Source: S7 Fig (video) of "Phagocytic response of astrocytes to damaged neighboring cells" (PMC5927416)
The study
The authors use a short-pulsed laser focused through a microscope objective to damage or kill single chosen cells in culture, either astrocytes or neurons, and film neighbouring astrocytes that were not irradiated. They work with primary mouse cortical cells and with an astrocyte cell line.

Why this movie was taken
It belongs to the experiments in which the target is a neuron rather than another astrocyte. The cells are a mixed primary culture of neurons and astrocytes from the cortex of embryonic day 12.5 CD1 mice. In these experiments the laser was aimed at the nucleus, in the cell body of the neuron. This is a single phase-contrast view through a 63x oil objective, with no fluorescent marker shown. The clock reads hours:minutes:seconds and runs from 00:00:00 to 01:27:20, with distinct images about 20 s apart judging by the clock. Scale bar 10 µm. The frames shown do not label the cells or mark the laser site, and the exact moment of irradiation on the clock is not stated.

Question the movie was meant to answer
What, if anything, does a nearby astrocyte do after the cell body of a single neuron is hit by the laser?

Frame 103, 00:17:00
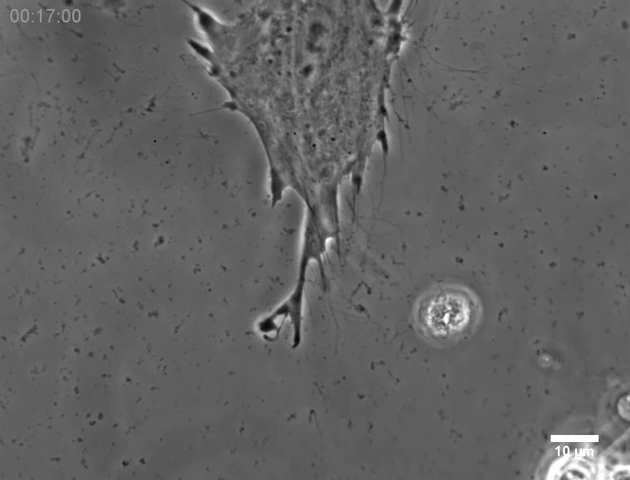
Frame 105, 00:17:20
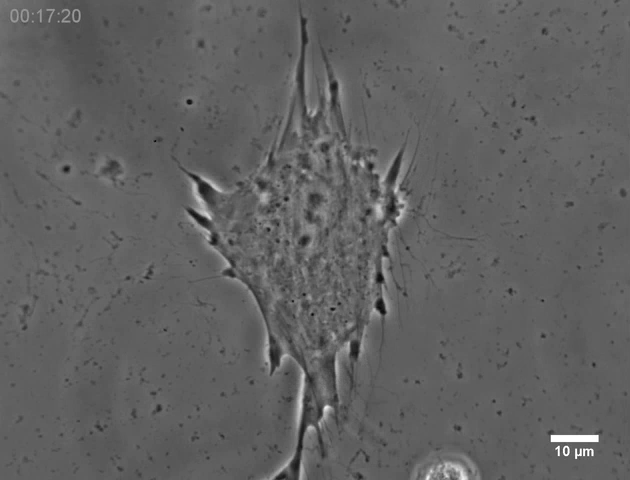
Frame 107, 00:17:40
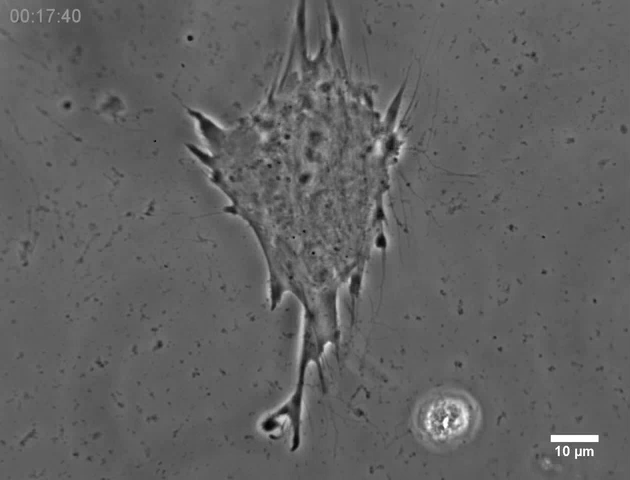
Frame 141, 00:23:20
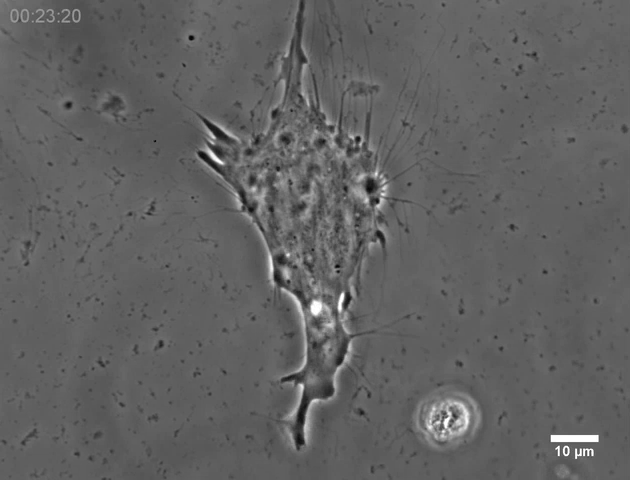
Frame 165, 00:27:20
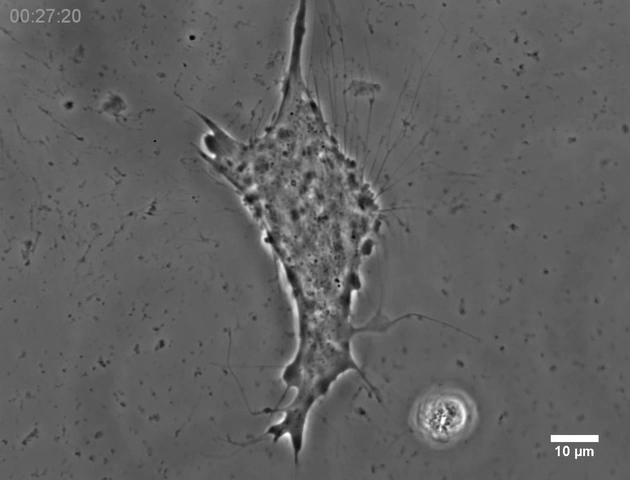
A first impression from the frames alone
The astrocyte reaches the corpse from the spot and along the line where the dead neuron's leading neurite had adhered. Seen: before the hit the neuron's forked growth cone grips the astrocyte shaft. Afterwards its tapered stump stays there, then fades to a ghost by about 00:13:40. After rough correction for the stage moves, the spike that appears at about 00:25, the brief thread to the corpse at 00:27:50 and the lasting strands from 00:44:20 all come from nearly the same place and run close to the old stump line. Inference: the astrocyte may follow a track of neurite membrane, adhesion molecules or matrix instead of, or as well as, a diffusible gradient. In that case earlier living contact would decide where the corpse is found. The notes mention old remnants only in passing.

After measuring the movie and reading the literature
Astrocyte's first probe starts at old contact
In one filmed cell, an astrocyte's first probe towards a laser-killed neuron started where the neuron's branch had been attached but then veered off the old line, and later strands followed that line no more clearly than aiming at the corpse alone would produce.

First, what could not be tested. This is one astrocyte and one neuron. No membrane label, no curved neurite and no matched untouched neuron were available, so track-following can be neither shown nor excluded here.

Before the hit, the neuron held the astrocyte's narrow process with a forked growth cone. Its soma rounded between frames 41 and 43, and its broken neurite remained as a tapered stump that paled to a beaded ghost by frames 83-91.

I registered the movie to debris on the dish. The stump did not stay put: it swung from about 19 to 33-35 degrees and its fork moved about 4 um. The 'old line' is therefore two possible lines. The first spike and thread start within about 1 um of the ghost, at the old attachment corner. That part of the observation holds. They then run 15-21 degrees away from it and the thread lands about 5 um to one side, by an older fibre. Of the lasting strands, the lower group at frames 267-291 starts 4-5 um off the ghost, though close to the earlier neurite line; the upper group lies about 1-3 um from the ghost.

Geometry makes this hard to read. A neurite joining the soma to the facing astrocyte edge necessarily points from that edge to the corpse. Against random aim at the corpse, none of 5 strands is significantly closer to the ghost; against the living line 1 of 5 is (P = 0.02, uncorrected). Some results go the other way: 4 of 5 strands beat the null median for the ghost, and the mean offset is smaller from the ghost (10.8 degrees) than from the corpse centre (14.5). These strands are not independent.

In the other movies, one astrocyte that had not touched its target still reached it (S2). In S5 a lamella advances astride a cut neurite's ghost, and the paper says this cell 'continues to move along the damaged neurite'. The paper also shows more phagocytosis in connected than isolated astrocyte pairs, 71/111 against 33/128, and proposes tension through a filopodium. Fig 12 shows this very cell without discussing the stump line in its caption.

Verdict: the shared starting point of the first probe is seen; the shared line is only partly seen; its cause is untested. Geometry is the simplest account, at about 65%. The general ideas are already in the source paper, and what is new is one inconclusive registered comparison. The useful next experiment labels the neuronal membrane and chooses neurons with curved neurites.

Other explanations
(1) Following neurite membrane or adhesion residue: about 20%. For: spike base on the ghost, upper strand within about 2.3 um and 5 deg at 291-303, lower strands near the living line, S5, 4 of 5 beat the null median. Against: first thread diverges; lower strands start 4-5 um from the ghost; no strand passes the ghost null; two reference lines give freedom to fit.
(2) Priming of the contact site only, by adhesion or by pull when the neuron rounds: about 12%. For: first spike from the old attachment corner; authors propose tension. Against: that corner also faces the corpse, so its position does not discriminate. No force was measured.
(3) Registration or focus artefact: about 3%. Registration agrees; focus changes between frames and thin strands may be missed.

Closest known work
PMC5927416 (source, opened): nearest. Same: astrocyte moving along a damaged neurite (Fig 5), prior contact raising phagocytosis (Fig 10). Left as new: only the registered comparison of stump and later protrusions in this one cell, which is inconclusive.
PMC7481337 (opened, keyword passages only): same laser approach, calcium in responding astrocytes; returned passages do not discuss neurite tracks.
PMC4553390 (abstract only, not opened): microglia engulfing laser-killed zebrafish neurons; different cell, in vivo.
PMC5662575 (abstract only, not opened): protrusions guided by local fibre orientation; general mechanism, no corpse.

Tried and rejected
First registration script failed at the stage jump, replaced by patch voting. A combined angle script gave no output and was split. The automatic angle map also picks up ghost beads, debris and the cell edge, so mainly frames 155-201 are used. S7 against S2 latency is one cell each with different targets and gaps, so not a test. Mean offsets (10.8 deg from ghost, 10.5 from frame-73 stump, 13.5 from living line, 14.5 from corpse centre) lean towards the track reading but rest on five hand traces from one cell. Not run: randomised directions for all filopodia, blinded tracing. Searches found no paper on this exact question, but only five were made, so absence in print is not claimed.

